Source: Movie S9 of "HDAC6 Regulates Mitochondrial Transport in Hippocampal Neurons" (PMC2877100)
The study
The authors culture hippocampal neurons, apply drugs acting on the tubulin deacetylase HDAC6 or on the Akt-GSK3β pathway, and film mitochondria in axons by time-lapse fluorescence microscopy, alongside biochemical measurements of tubulin acetylation.

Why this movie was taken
It is the last of three one-hour recordings (before the drug, first hour after, second hour after) for niltubacin (20 µM), a tubacin analog reported not to inhibit HDAC6, used as a control compound. This file covers the second hour after it was added. Mitochondria are labelled red with MitoTurboRFP, delivered by lentivirus; nothing else is labelled. Single panel showing a segment of axon, widefield fluorescence, 63× oil objective, 37 °C. One frame every 10 s, 360 frames; the printed clock (h:min:s) runs from 00:00:00 to 00:59:49. No scale bar is visible, and the direction of the cell body is not stated.

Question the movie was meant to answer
How do mitochondria in this axon segment behave during the second hour in niltubacin, in terms of how many move and how fast?

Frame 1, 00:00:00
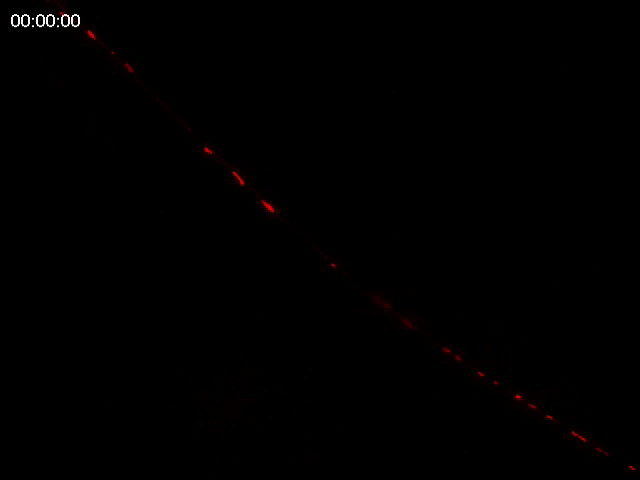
This axon distributes its mitochondria along a single thin process, where each one supplies ATP and buffers calcium locally. Axonal microtubules generally point their plus ends away from the cell body, so kinesin-1, linked through Miro and Milton/TRAK, carries mitochondria outward while dynein carries them back. In cultured neurons most axonal mitochondria are parked at any moment, held partly by anchors such as syntaphilin, and a minority run and pause. HDAC6 removes acetyl groups from α-tubulin. Acetylated microtubules have been reported to recruit these motors better, but acetylation alone did not change kinesin-1 velocity or run length in a purified system (PMC3411631). Niltubacin resembles tubacin but reportedly spares HDAC6, so this recording tests whether the compound or long imaging alters traffic without that inhibition.

One hour into the drug, the axon still holds roughly twenty separate MitoTurboRFP-labelled mitochondria, strung in single file. One half carries fewer, mostly longer rods with wide gaps between them; the other carries short, closely spaced ones. Three blurred mitochondria near the middle, two of them close together, probably lie where the axon leaves the focal plane. The organelles are discrete, with no obvious pile-up suggesting a transport block. A still frame cannot separate parked from moving mitochondria, and with the cell body's direction unknown, later runs cannot be called anterograde or retrograde.

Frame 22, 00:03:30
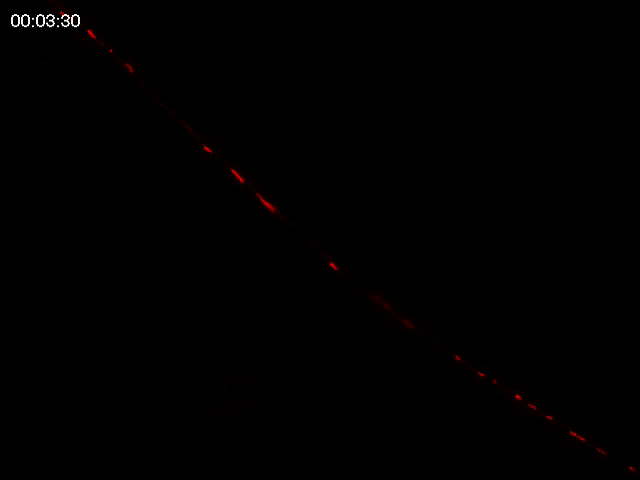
One mitochondrion has made a sustained run along the axon while nearly all the others stayed parked, so the transport machinery still works in the second hour of niltubacin. The organelle at the inner edge of the closely spaced group left its neighbour, travelled toward the sparser half, and passed the blurred, stationary mitochondria. Its signal blurred as it did so, which supports the earlier guess that the axon leaves focus there. By 03:30 it had apparently reached the lone small mitochondrion beyond, whose spot is now larger and brighter; overlap explains this without requiring fusion.

The net advance over more than three minutes, all one way, fits processive motor-driven transport on microtubules rather than diffusion, though kinesin and dynein cannot be told apart here. It was not steady: the runner moved inward at a moderate pace, barely advanced beside the nearest blurred resident from about 01:30 to 02:30, then covered more ground in the last minute than in the two and a half minutes before. Motor disengagement or a brief tether at that resident could explain the pause.

The thick, bright rod also lengthened and thinned toward the sparser end. One mitochondrion may be stretching under motor pull, or two overlapping ones may be sliding apart.

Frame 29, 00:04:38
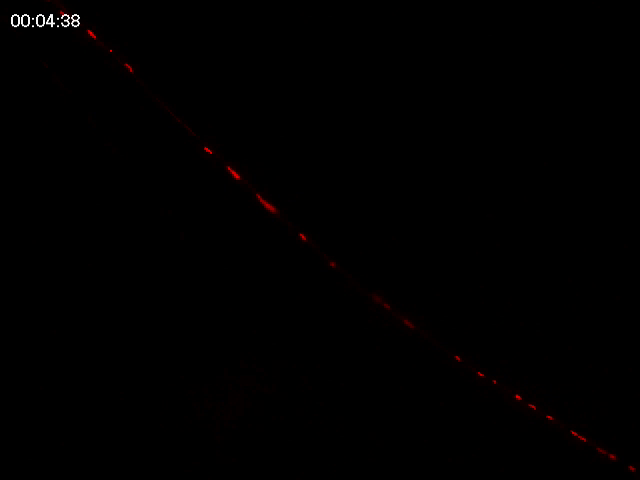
The travelling mitochondrion passed the lone small one without lasting fusion. By 03:48 it had emerged on the far side, leaving a dim small mitochondrion at the original site, so the brighter spot at 03:30 was overlap. A brief exchange of contents cannot be excluded. Its advance was uneven: it moved quickly as it separated, in smaller steps until about 04:18, then barely moved, stopping short of the next long rod. Such run-and-pause behaviour probably reflects motors detaching, opposing motors engaging or transient tethering.

A second mitochondrion is now moving the same way. The outermost organelle of the closely spaced group brightened at 04:18, and an extra one then appeared just inward of it and advanced, probably having entered from beyond the field. The middle of the three neighbouring rods also crept slightly toward the sparser end while the organelles on either side stayed put, a local shift rather than movement of the whole axon. Most others remained parked.

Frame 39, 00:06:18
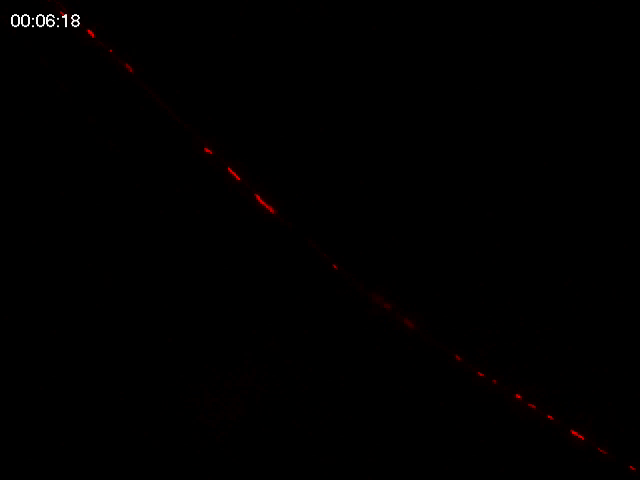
Both running mitochondria kept going toward the sparser half and ended up alongside parked ones. The first resumed in steps: it crept forward by 05:00, hardly moved to 05:08, then closed the gap, touching the long rod around 05:30-05:48. At 06:00 the rod's near end was bright where the two overlapped, and by 06:18 the runner could no longer be resolved. The rod is no longer than before, so the newcomer probably lies along it; fusion through mitofusins and OPA1 is possible, but a matrix marker of one colour cannot show it. A slight focus change also sharpened the rod.

The second runner passed a dim resident by 05:00, leaving it in place, and reached the next pair by about 05:08. It then slowed sharply, and the pair now reads as one brighter rod. Passing one parked organelle but slowing at others suggests these are not simple physical barriers; local tethering or lost motor engagement may stop the runners. Most other mitochondria stayed parked.

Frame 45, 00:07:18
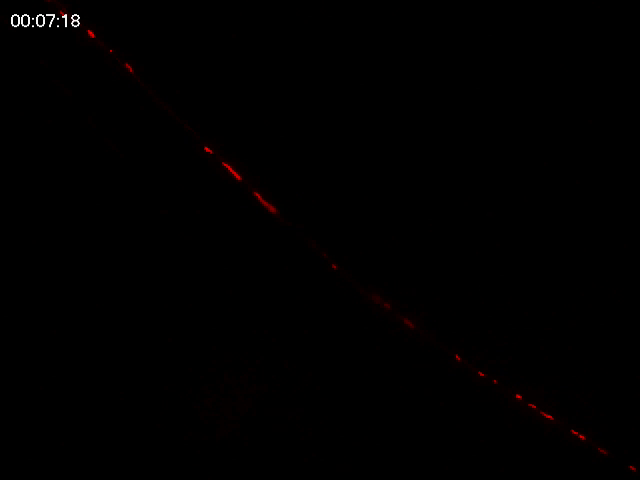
Both travelling mitochondria have restarted in the same direction, so their halts beside parked organelles were pauses rather than docking or lasting fusion. The first emerged from the long rod toward the sparser end at 06:38, and by 06:48 the rod was back to its earlier length, while the middle rod beyond it had become thicker and brighter. The runner apparently overlapped that rod until about 07:08; by 07:18 the rod had lengthened on its far side, probably as the runner began to leave.

The second runner left its pair between 06:38 and 06:48, and the two residents are resolvable again. It reached the next small mitochondrion by about 07:00, and the combined signal now extends inward.

The repeated quick hops and dwells at neighbours suggest temporary tethering or motor disengagement, though brief content exchange remains possible. The shared direction is compatible with one motor type driving both, while near-simultaneous restarting may be coincidence. Most others stayed parked.

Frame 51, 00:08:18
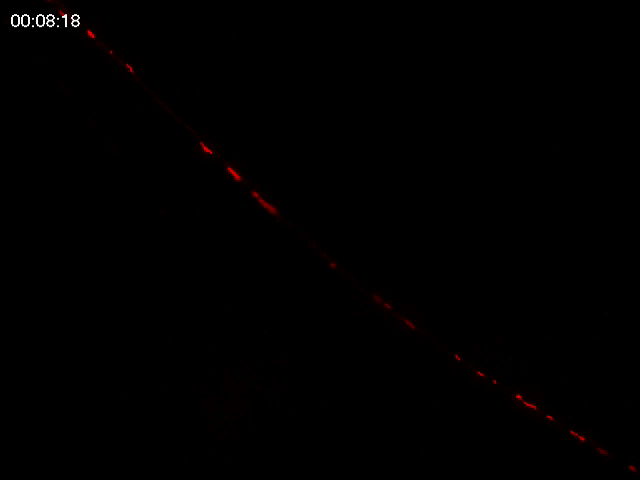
Both travelling mitochondria made another quick hop and then lingered beside the next resident, so the run-and-pause traffic persists in niltubacin. The first left the middle rod toward the sparser half, was briefly resolved in the gap at 07:30, and reached the outermost of the three rods by 07:38. The middle rod shortened again once it left, confirming that the earlier lengthening was overlap rather than stable fusion. The two signals were compact by 07:48; the outermost rod then extended gradually on its far side, probably as the runner slid past.

The second runner left its small neighbour by 07:30 and overlapped the next one inward, which stayed brighter. By 08:18 that signal reached further inward, suggesting slow onward movement.

Repeated fast crossings of gaps and slower passage at residents fit motors that stay usable but meet crowding, shared tracks or transient tethers; this movie cannot distinguish these. Most other mitochondria remained parked. A bead-like end on the long rod is clear only at 08:18, too briefly to call fission.

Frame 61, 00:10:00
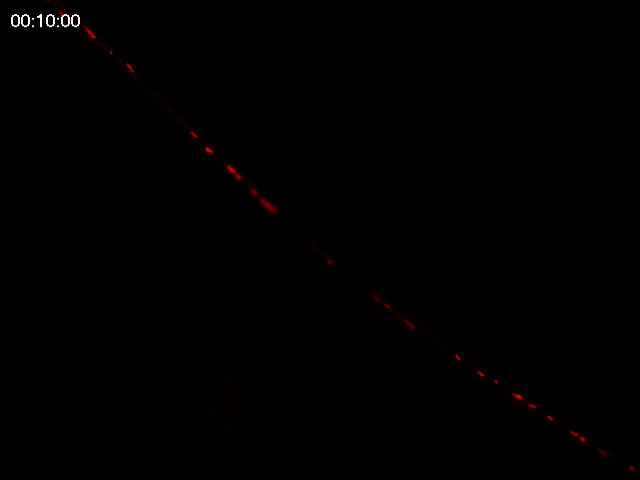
The first travelling mitochondrion has cleared the outermost of the three rods, so its latest dwell was another pause on the way. The elongated signal stretched further by 09:08 and resolved into two organelles by 09:30. By 10:00 the leading one was clearly apart, and a short resident remained in place. Passage took about two minutes, far longer than the quick hop before it, consistent with drag, tethering or opposing motors where mitochondria share the narrow axon.

The second runner slid slowly inward off its resident. The continuous signal at 08:48 became a brighter compact organelle with a dimmer one behind it by 09:08. The runner then stalled there, possibly over another resident.

The bead at the long rod's end now persists behind a narrow gap. Fission, probably through Drp1, is possible, but the pieces hardly separated, so two abutting mitochondria explain it equally well. A waist in the middle rod at 10:00 is too recent to interpret. Most others stayed parked.

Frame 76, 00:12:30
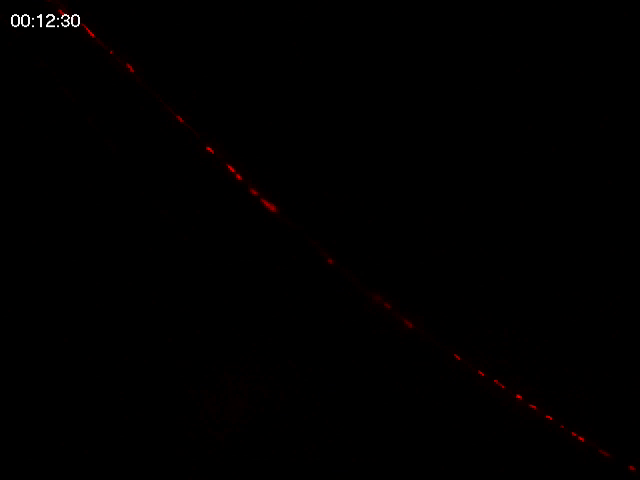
The first travelling mitochondrion has now halted in open axon. It made one quick hop toward the sparser half by 10:18, then stayed essentially in place for more than two minutes, with no labelled resident beside it. This weakens the idea that pauses require a mitochondrial neighbour; motor disengagement, opposing motors, local Ca²⁺ acting through Miro, or tethering to an unlabelled structure would also fit.

The second runner stayed beside its resident until about 12:00, then restarted in the same direction. By 12:30 the combined signal there had dimmed to leave the resident, while the next small mitochondrion inward had become elongated, evidently by overlap with the runner. The two runners therefore pause and restart independently.

A third mitochondrion made a short move. A small, faint one separated from the pair the second runner had passed, hopped toward the sparser half at about 11:20-11:30, and then stopped in the gap before the next resident. It could be a piece released by fission, or a small organelle that had been overlapping the pair.

The waist in the middle rod persists as a narrow gap, but its halves have hardly separated, so fission remains unproven. Most others stayed parked.

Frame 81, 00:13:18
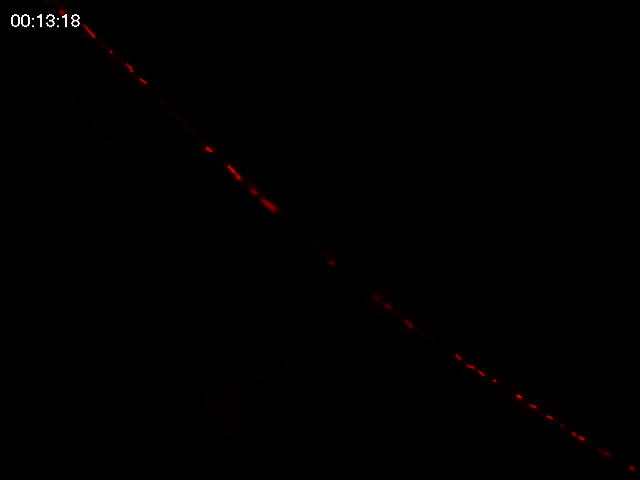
Both travelling mitochondria ran again in the same direction, so the first one's halt in open axon was also a reversible pause. It had barely shifted by 12:38, then ran toward the sparser half, at first slowing from frame to frame, and lay just short of the next resident at 13:18. The slowing could reflect motors disengaging or rising drag near a neighbour.

The second runner left its small resident in place, overlapped the next mitochondrion inward by 13:00 and emerged beyond it by 13:18. That passage took about 20 seconds, against minutes at earlier residents, so a parked mitochondrion alone does not set dwell time; tethering or motor state probably varies from stop to stop.

The gap in the middle rod looks shallower, but a dip remains and small focus changes alter its depth, so this says little for or against fission. The faint mitochondrion that hopped earlier within the closely spaced group has stayed where it stopped, so its movement was a short hop followed by a halt.

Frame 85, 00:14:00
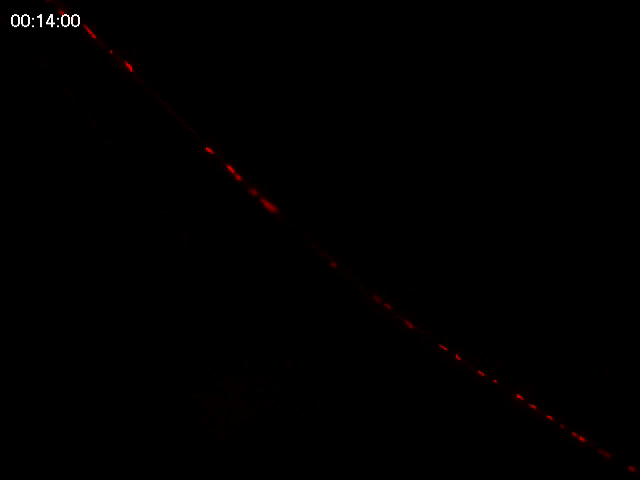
Both runners kept moving toward the sparser half, but met their next parked mitochondria with different outcomes. The second overlapped the innermost resident of the closely spaced group by 13:30. The pair formed one compact, bright signal at 13:38, stretched on the far side at 13:48 and resolved into two at 14:00, with the resident still in place. It was therefore passed in about half a minute without lasting fusion, and the runner is now in the gap beyond.

The first runner closed its short gap by 13:30 and has remained merged with its resident as one brighter signal. This may be another dwell from tethering or motor disengagement; overlap and fusion cannot yet be separated.

The gap in the middle rod is distinct again at 14:00. Its two parts have not moved apart, so this is probably a change in how sharply a fixed waist or junction is imaged; two abutting mitochondria, or one rod with a thin waist, would fit. Most others stayed parked.

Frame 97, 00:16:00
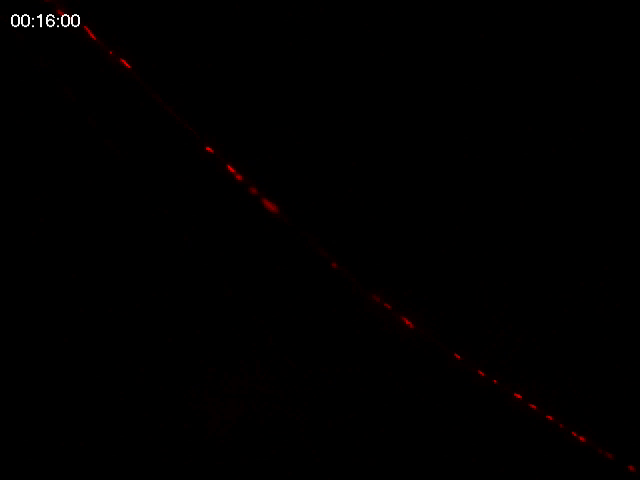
The second runner crossed the gap beyond the closely spaced group and drew alongside the next parked mitochondrion toward the sparser half. It advanced unevenly: its steps shrank until it was nearly stationary in open axon at about 15:00-15:08, then it restarted and hopped onto the resident between 15:08 and 15:30. By 15:38 the two formed one brighter signal, which persists at 16:00. The near-stop came before contact and ended without it, so reduced motor engagement, opposing motors or local tethering can halt the runner away from a mitochondrial neighbour, as happened to the first runner. Overlap remains likelier than fusion given its earlier passages, though this marker cannot decide.

The first runner remains merged with its resident, but their combined signal lengthened and thinned on the far side. The runner is probably sliding past slowly, as at the outermost rod; a single fused mitochondrion stretching under motor pull is also possible.

The narrow gaps in the middle rod and at the long rod's bead persist without widening. Most others stayed parked.

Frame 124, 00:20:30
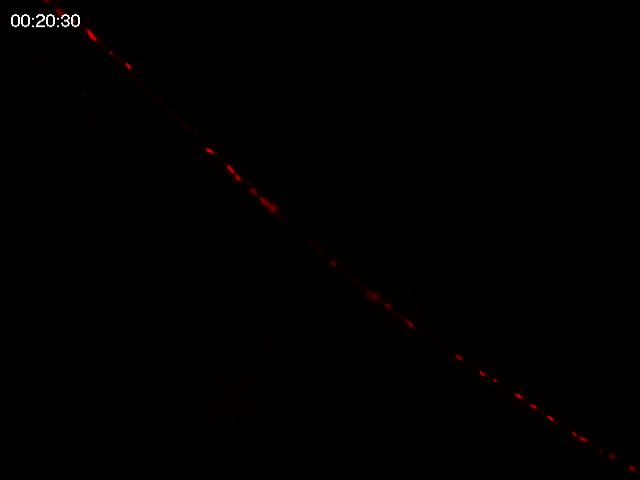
Both runners have passed their residents and kept moving toward the sparser half. The second separated from its parked neighbour by 18:18, when it was resolved beyond it. By 19:00 it apparently overlapped the next small mitochondrion, and by 19:38 it had reached the blurred one, whose signal remains longer and brighter at 20:30. It therefore dwelt for minutes at one resident, then passed another in about a minute, again suggesting that tethering or motor state varies between stops.

The first runner's signal stretched slowly along the axon to the tiny resident beyond. It then broke free all at once: a long organelle crossed the tiny resident at 20:08, touched the thick rod at 20:18, and lay over it by 20:30, leaving the short and tiny residents in place. Nearly seven minutes of slow stretching ended by a hop of about 20 seconds suggests a tether or opposing motor giving way, although fusion followed by fission cannot be excluded.

The faint mitochondrion in the closely spaced group restarted too. After more than eight minutes at rest it hopped the same way at 20:08 and merged with the next resident by 20:18. At that group's outer end a dim resident has become two, the larger part having crept slowly the opposite way. Most others stayed parked.

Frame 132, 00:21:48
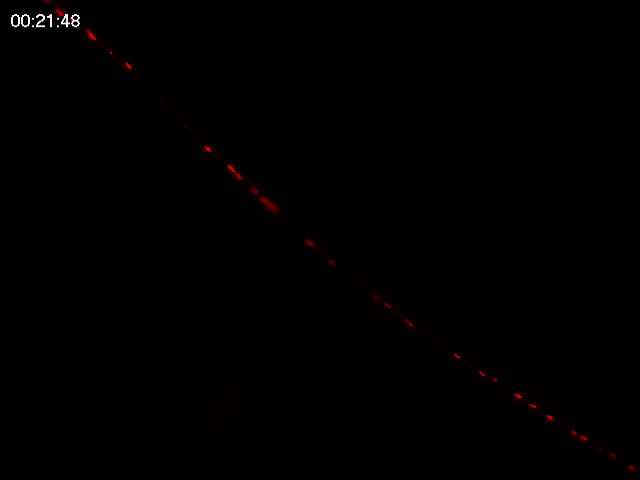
Both long-distance runners restarted, so motor-driven transport remains active more than 20 minutes into this recording. The second still lay over the blurred mitochondrion at 20:38, but by 21:00 it was clear on the sparser side, and the blurred one had returned to a shorter, dimmer form. That confirms the earlier lengthening was overlap. The runner closed on the next small resident by 21:08, merged with it into one bright signal at 21:18, and was separate on the far side by 21:38, with the resident still in place. Passing this resident in about half a minute, after a longer halt at the previous one, again points to variable tethering or motor engagement rather than simple obstruction. At 21:48 it lies in open axon between that resident and the long rod.

The first runner slid off the thick rod toward the sparser end: a thin extension projected beyond the rod at 21:08-21:30 and had gone by 21:48, when the next resident outward became brighter. The thick rod stayed in place, which favours passage over lasting fusion here. Most others stayed parked.

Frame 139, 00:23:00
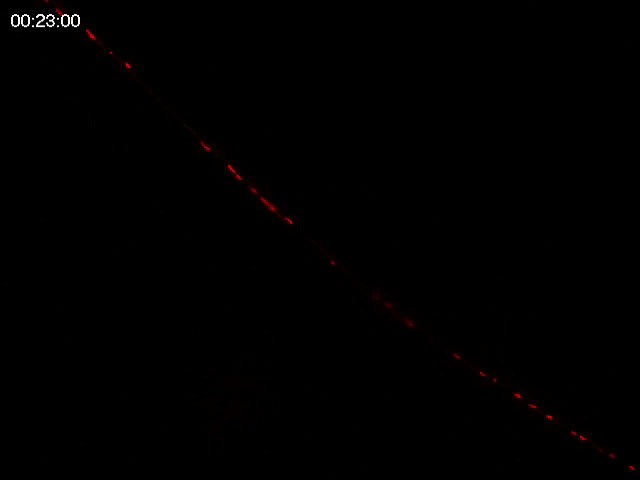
The first travelling mitochondrion finishes its trip and apparently leaves the imaged segment at the sparser end. At 22:00-22:08 it bridged the last two residents there, it lay over the last one at 22:18-22:38, and by 23:00 both residents had returned to their earlier brightness. It has thus crossed well over half of the visible axon with many pauses and no sustained reversal. In zebrafish axons, too, mitochondria mostly resume in the original direction after a pause (PMC6579510).

The second runner slowed and then hopped again the same way, so motors still carry it after a partial stall. From 21:48 to 22:48 it crept forward in small steps through open axon, much more slowly than in its previous run. By 23:00 it had covered more ground in one frame than in the whole preceding minute, and it now lies just short of the long rod. Slow creep followed by a burst suggests intermittent motor engagement, or release from an opposing motor or weak tether.

The outermost of the three rods shifted slightly the same way and lengthened on its far side from about 22:18. Stretching or two overlapping mitochondria sliding apart could explain this; the long rod's sharper outline is a focus change. Most other mitochondria stayed parked.

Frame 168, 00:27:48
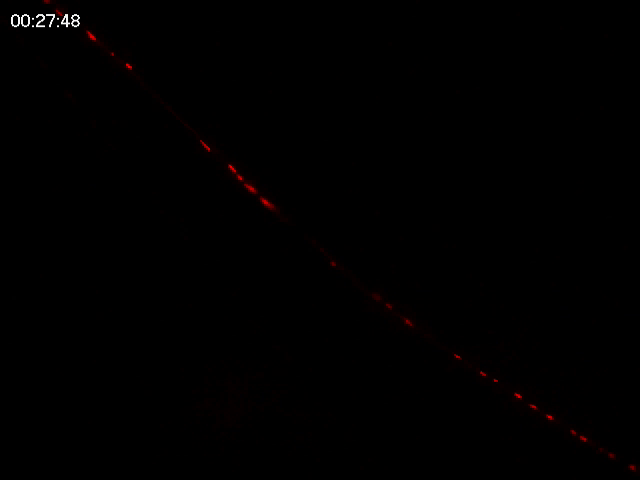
The second travelling mitochondrion has slid along the whole long rod and now overlaps the bead at its far end, so transport toward the sparser half continues, but slowly. It barely advanced by 23:48, then met the rod's near end by 24:38. The combined signal became continuous through the gap to the bead at 25:18 and 26:08. By 27:00 the gap had reopened, the bead held about twice its earlier signal and the rod was back to its earlier total, which favours sliding overlap over lasting fusion, although a brief content exchange cannot be excluded.

This passage took over two minutes, against about half a minute at several small residents. A longer shared stretch of axon may add drag, but tethering or opposing motors could also slow the runner.

A second bright part then began to move the same way. It left the rod's near end at about 27:18 and was well along the rod by 27:48, while the near end shortened. It may be another small mitochondrion that had been overlapping the rod, or a piece divided from it.

The outermost rod's lengthening went no further, so it does not indicate a departing mitochondrion. Most others stayed parked.

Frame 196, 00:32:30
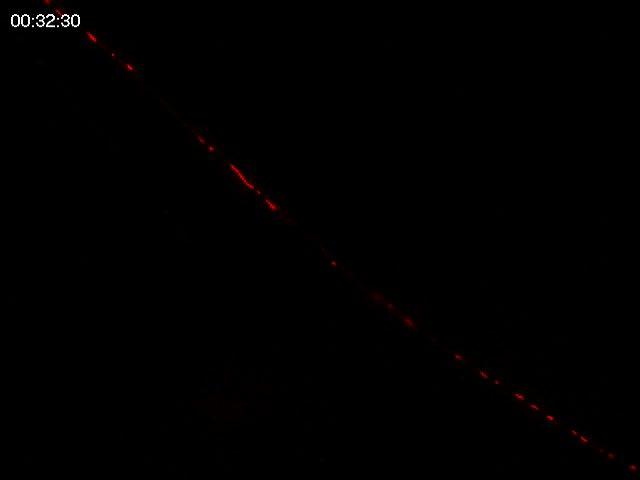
The traffic at the bead now involves more than one mobile mitochondrion. The bright part that had started along the long rod crossed the gap and joined the bead's cluster by about 28:30, leaving the rod permanently dimmer. The cluster became compact, then abruptly extended toward the middle rod at about 29:18, and the two nearly joined by 30:08. By 32:30 they form one long thread, while a small bead again sits behind a gap next to the long rod. The second runner is probably part of this thread, but identities can no longer be followed through the cluster. The bead left behind favours sliding overlap over lasting fusion there; whether the runner and middle rod are fused cannot yet be told.

The outermost rod now reads as two pieces, a longer outer one and a compact inner one, separated by a gap from 30:08 through 32:30. Fission, probably through Drp1, is a reasonable guess, but two overlapping mitochondria sliding apart also fit, and would explain the lengthening seen near 23:00. Most others stayed parked.

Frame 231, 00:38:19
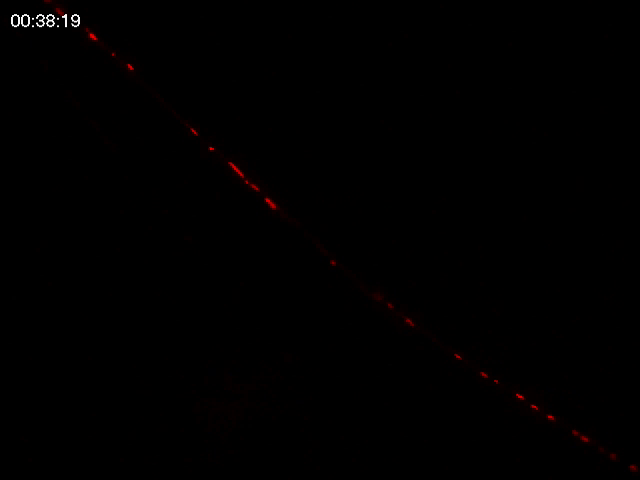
The outer piece of the outermost rod has left its partner, creeping toward the sparser half while the compact inner piece stayed put. It barely shifted until about 34:30, then advanced gradually, widening the gap through 38:19. These are therefore now two independently moving mitochondria. Fission or the separation of overlapping organelles could have produced them, and slow, intermittent motor pull against a tether would explain the pace.

The small bead drifted the opposite way, reaching the long rod by about 35:18 and becoming hard to resolve by 37:19. Such local reversal could reflect opposing motors, or slack in a crowded axon.

By 38:19 the long thread reads as a thicker rod with a tiny spot and a short segment trailing behind it. This favours the runner and middle rod overlapping without lasting fusion, but fission, or the bead moving back, also fits one frame. No long run occurred in this interval; most others stayed parked.

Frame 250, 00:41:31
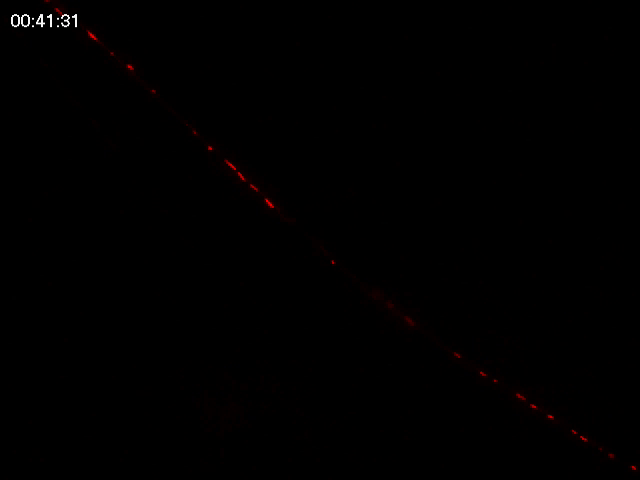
The outer piece from the outermost rod has given rise to a small mitochondrion that runs toward the sparser half, so transport has resumed after the quiet interval. Through 39:19 that piece looked single; by 40:01 it was two adjoining spots. The leader moved modestly by 40:31, ran much faster to 41:01 and slowed again by 41:31. The organelle left behind is smaller and dimmer, consistent with fission dividing the matrix marker, but separation of two overlapping mitochondria fits equally well. Slow separation followed by a burst suggests motors freeing cargo from a tether or partner.

The thick part of the former thread resolved into two pieces by 38:49, and the tiny spot no longer stands apart. The narrow gap has persisted with little further separation. This supports overlap of the runner and middle rod without lasting fusion, although fission remains possible.

Most others stayed parked; dimming near the middle is a focus change.

